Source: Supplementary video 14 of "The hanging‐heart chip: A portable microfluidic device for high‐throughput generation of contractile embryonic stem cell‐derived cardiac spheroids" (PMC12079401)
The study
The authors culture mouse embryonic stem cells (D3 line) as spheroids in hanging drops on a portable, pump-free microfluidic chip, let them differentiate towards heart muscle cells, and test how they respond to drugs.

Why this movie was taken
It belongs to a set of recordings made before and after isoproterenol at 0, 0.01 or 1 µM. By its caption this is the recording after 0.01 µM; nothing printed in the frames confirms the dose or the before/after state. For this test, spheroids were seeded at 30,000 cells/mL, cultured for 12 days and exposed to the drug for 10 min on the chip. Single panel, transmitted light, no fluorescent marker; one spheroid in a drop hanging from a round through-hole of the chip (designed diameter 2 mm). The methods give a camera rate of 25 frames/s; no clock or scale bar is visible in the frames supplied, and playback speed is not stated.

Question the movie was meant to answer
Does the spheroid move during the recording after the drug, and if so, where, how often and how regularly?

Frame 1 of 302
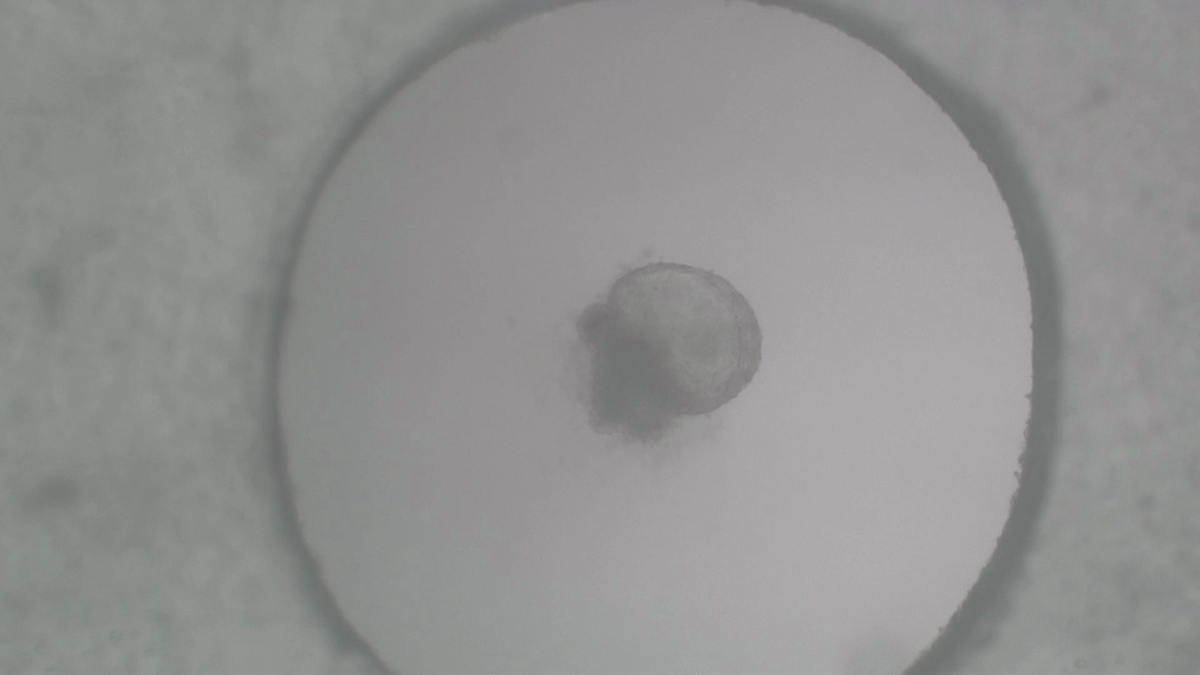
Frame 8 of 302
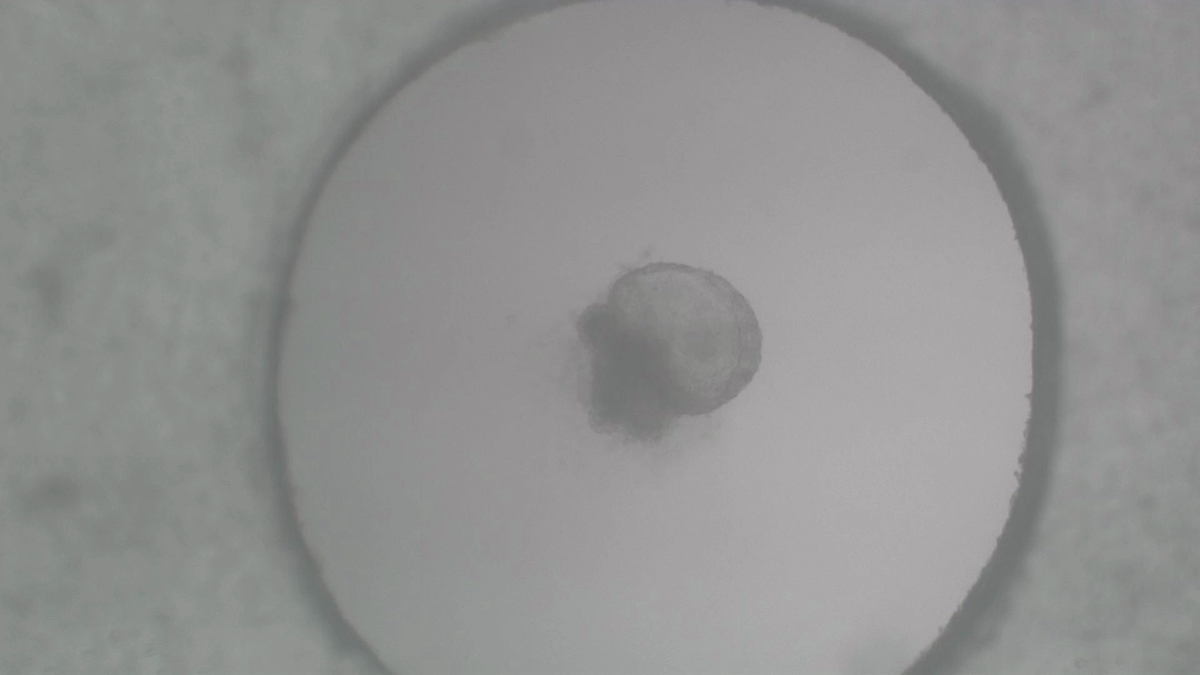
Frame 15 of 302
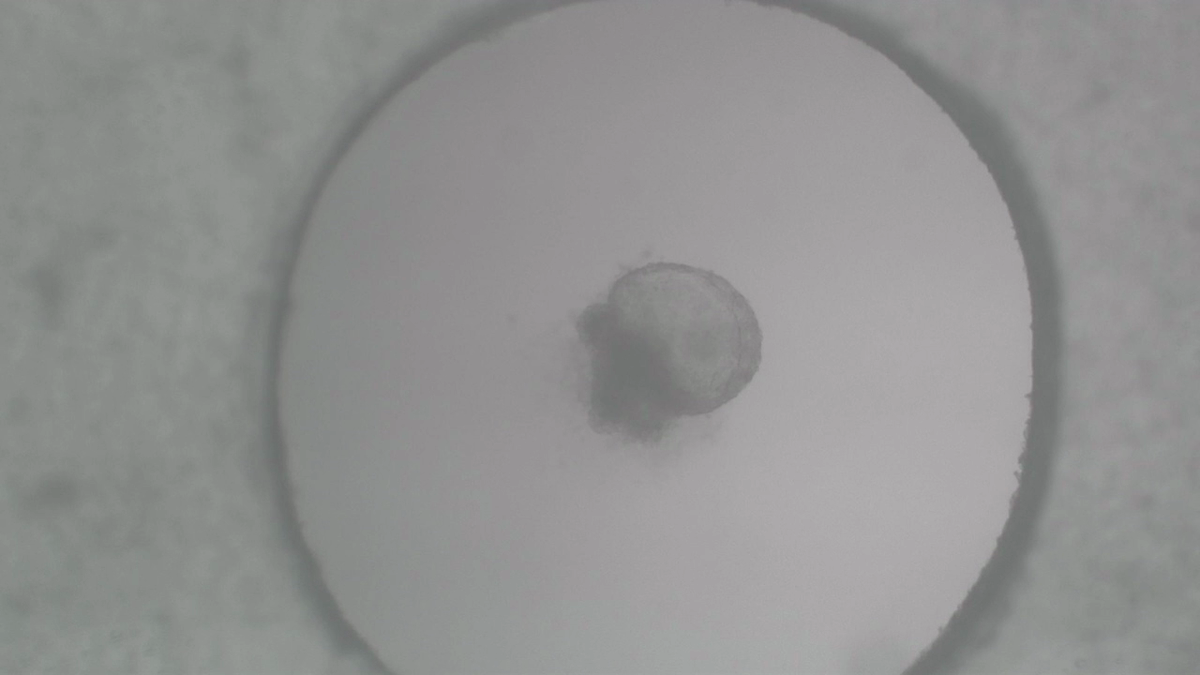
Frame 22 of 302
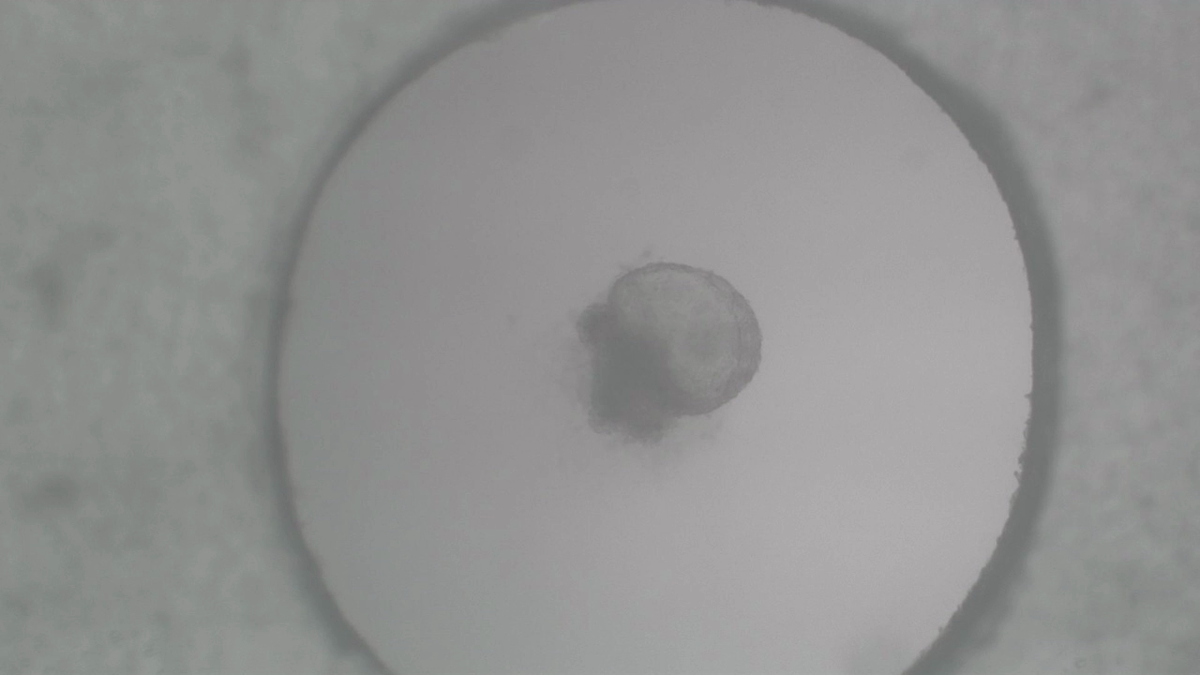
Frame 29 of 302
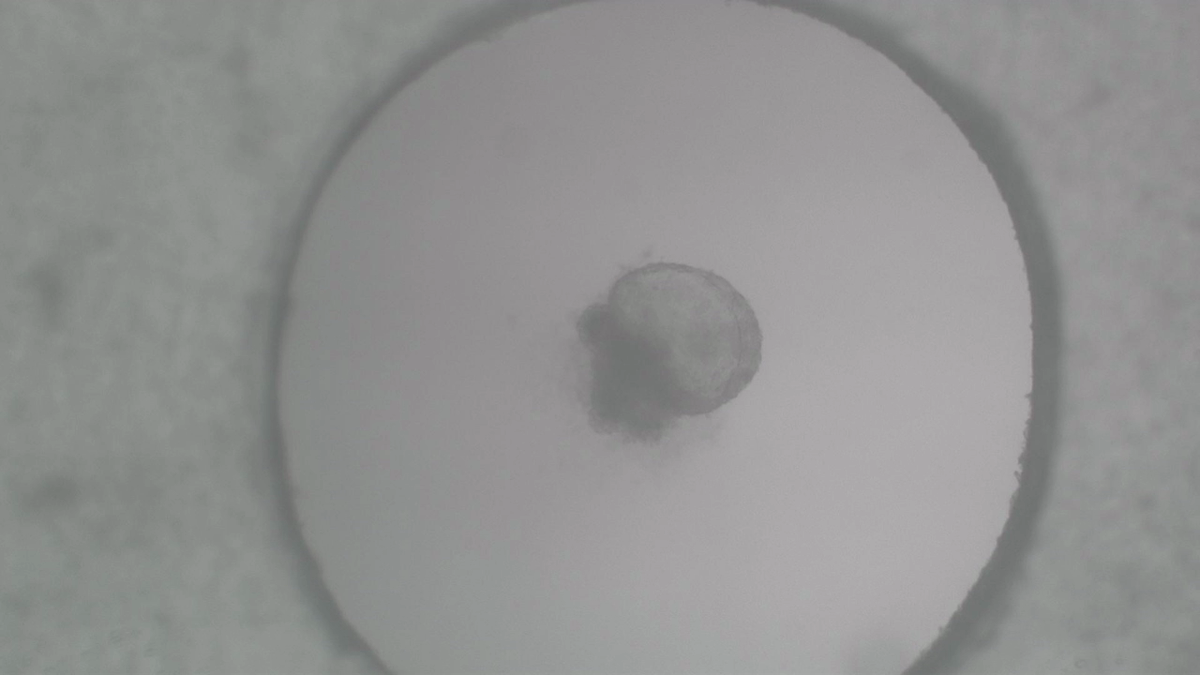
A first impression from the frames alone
Slow, steady beat after a drug that should speed it, with before/after captions that do not seem to pair. My notes count 16 beats with a mean interval of 0.62 s, about 1.6 per second, with full rest between beats and no trend in strength. Beta-adrenergic stimulation usually quickens pacing and relaxation. By shape, this body most resembles, after rotation, the one captioned as before 1 µM (about 2.1 beats per second in my notes), not the one captioned as before 0.01 µM. If that match is right, the caption dose is wrong and the rate fell after the drug. Cooling during handling, immature receptors, poor drug delivery or receptor desensitisation could each explain a fall; these are guesses. The other recordings are not among these frames, so the match rests on the earlier comparison.

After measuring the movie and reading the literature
Four heart-spheroid drug videos are paired wrongly
In all four isoproterenol videos the captioned before and after films show different spheroids in different holes, and one film captioned "after" carries the beat pattern the paper plots as "before", so this slow film is probably, though not provably, a before-drug film.

Untested first: this movie's own before or after state cannot be proved, because its regular beat matches no plotted trace one to one and the original files are unavailable.

What is seen is solid. The spheroid beats 16 times at 1.61 per second, intervals 0.621 ± 0.026 s, with flat rest and no clear trend, once repeated frames and a 1.07 Hz lamp banding are removed. The first reader's count is right.

The pairing suspicion is also right, for 4 of 4 drug films. Debris on the hole rim is a fingerprint: V14's rim is found in V15 ("before 1 µM") at 0.98 and at most 0.73 in four other movies; V13 and V16 match each other. Whole rims agree, and the untreated pair, V11 and V12, pairs correctly. Body landmarks agree by eye, although automatic body matching could not tell V15 from V11 as V14's partner.

The claimed fall in rate is probably wrong. Rims show who pairs with whom, not which came first; Figure 5a gives an order for one pair. Four irregular beats of its "1 µM_before" panel match V16, captioned AFTER 1 µM, within about 0.02 s. The alignment predicts a fifth beat 0.21 s before V16 begins, and V16 opens on the tail of a beat some 0.16-0.20 s old. V13, captioned "before 0.01", must then be after 1 µM, and has that panel's rate of 2.02 per second. By rate alone, V15 (2.12) fits "0.01 µM_after" (about 2.16). V14 is left as before 0.01 µM, a one-place slip of captions. Against this, V14 is slower than that panel (1.61 against 1.83), with intervals that barely touch. The untreated films also differ from their panels (1.27 against about 1.11), so a plotted stretch need not be the published film.

With these labels, both spheroids quicken, 1.61 to 2.12 and 0.55 to 2.02 per second, while one untreated spheroid stays at 1.27. Two spheroids cannot establish a drug effect, but the direction is the one the paper reports and the one seen in D3-line embryoid bodies given isoprenaline (PMC3732289). Cooling or desensitisation is not needed; neither was tested. Why the captions slipped is unknown.

Figure S9 could not be displayed; its legend does not name the drug. What is new is only a labelling correction, useful to anyone reusing these films.

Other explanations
1. Captions correct, isoproterenol slowed this body (cooling, desensitisation, poor delivery). Against: V14 is not in the hole of its captioned partner (2 of 2 drug pairs fail). About 0.02.
2. V16/V13 relabelled as above, but V14/V15 captions right in state (V15 before, V14 after, only the dose wrong), so this body slowed from 2.12 to 1.61/s. For: V14 has no fingerprint and its rate is off its panel by 0.2/s. Against: V15 matches the "0.01 after" rate and its broad waveform; paper reports a rise. About 0.08.
3. Both pairs reversed relative to Fig 5a, i.e. figure wrong, captioned states right. Against: V16 fingerprint and opening tail. About 0.03.
4. Doses exchanged between pairs. Dose cannot be seen; V16 matches the 1 µM panel. About 0.03.
5. Different spheroids in similar moulded holes. Against: rim debris NCC 0.98 and body landmarks. Below 0.02.
6. Slow beat is flicker or frame-rate artefact. Flicker is at 1.07 Hz; the 1.61 Hz motion lies on the body after correction. Below 0.01.

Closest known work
Nearest: PMC12079401 (source, passages and Fig 5 opened): same experiment, reports rate rise; does not report the caption conflict, which is all that is left as new.
PMC3732289 (passages opened): mouse D3-line embryoid bodies, day 11-12, 1 µM isoprenaline raises beat rate in control bodies (electrode array, n = 4). Same line and similar age; differs in plating and readout.
PMC5618030 (passages opened): human cardiac organoids, pixel-motion counts, 30 to 40 bpm with 100 µM isoproterenol. Same type of readout; differs in species and dose.
PMC4922542 (passage opened): notes that human ES-derived heart cells quicken with isoproterenol.
PMC4927095 opened, no relevant passage.

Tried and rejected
Uncorrected first component gave 1.07, 1.12, 0.95, 1.15 and 1.23/s for V14, V15, V16, V11, V12: rejected as banding. Automatic body rotation match: not selective for V14. First rim registration script failed, rerun in a check. Figure file not in sandbox, so peaks read by eye. Fingerprinting V14 and the 0 µM films against their panels failed: intervals differ. Viewing Fig S9 in the docx failed.

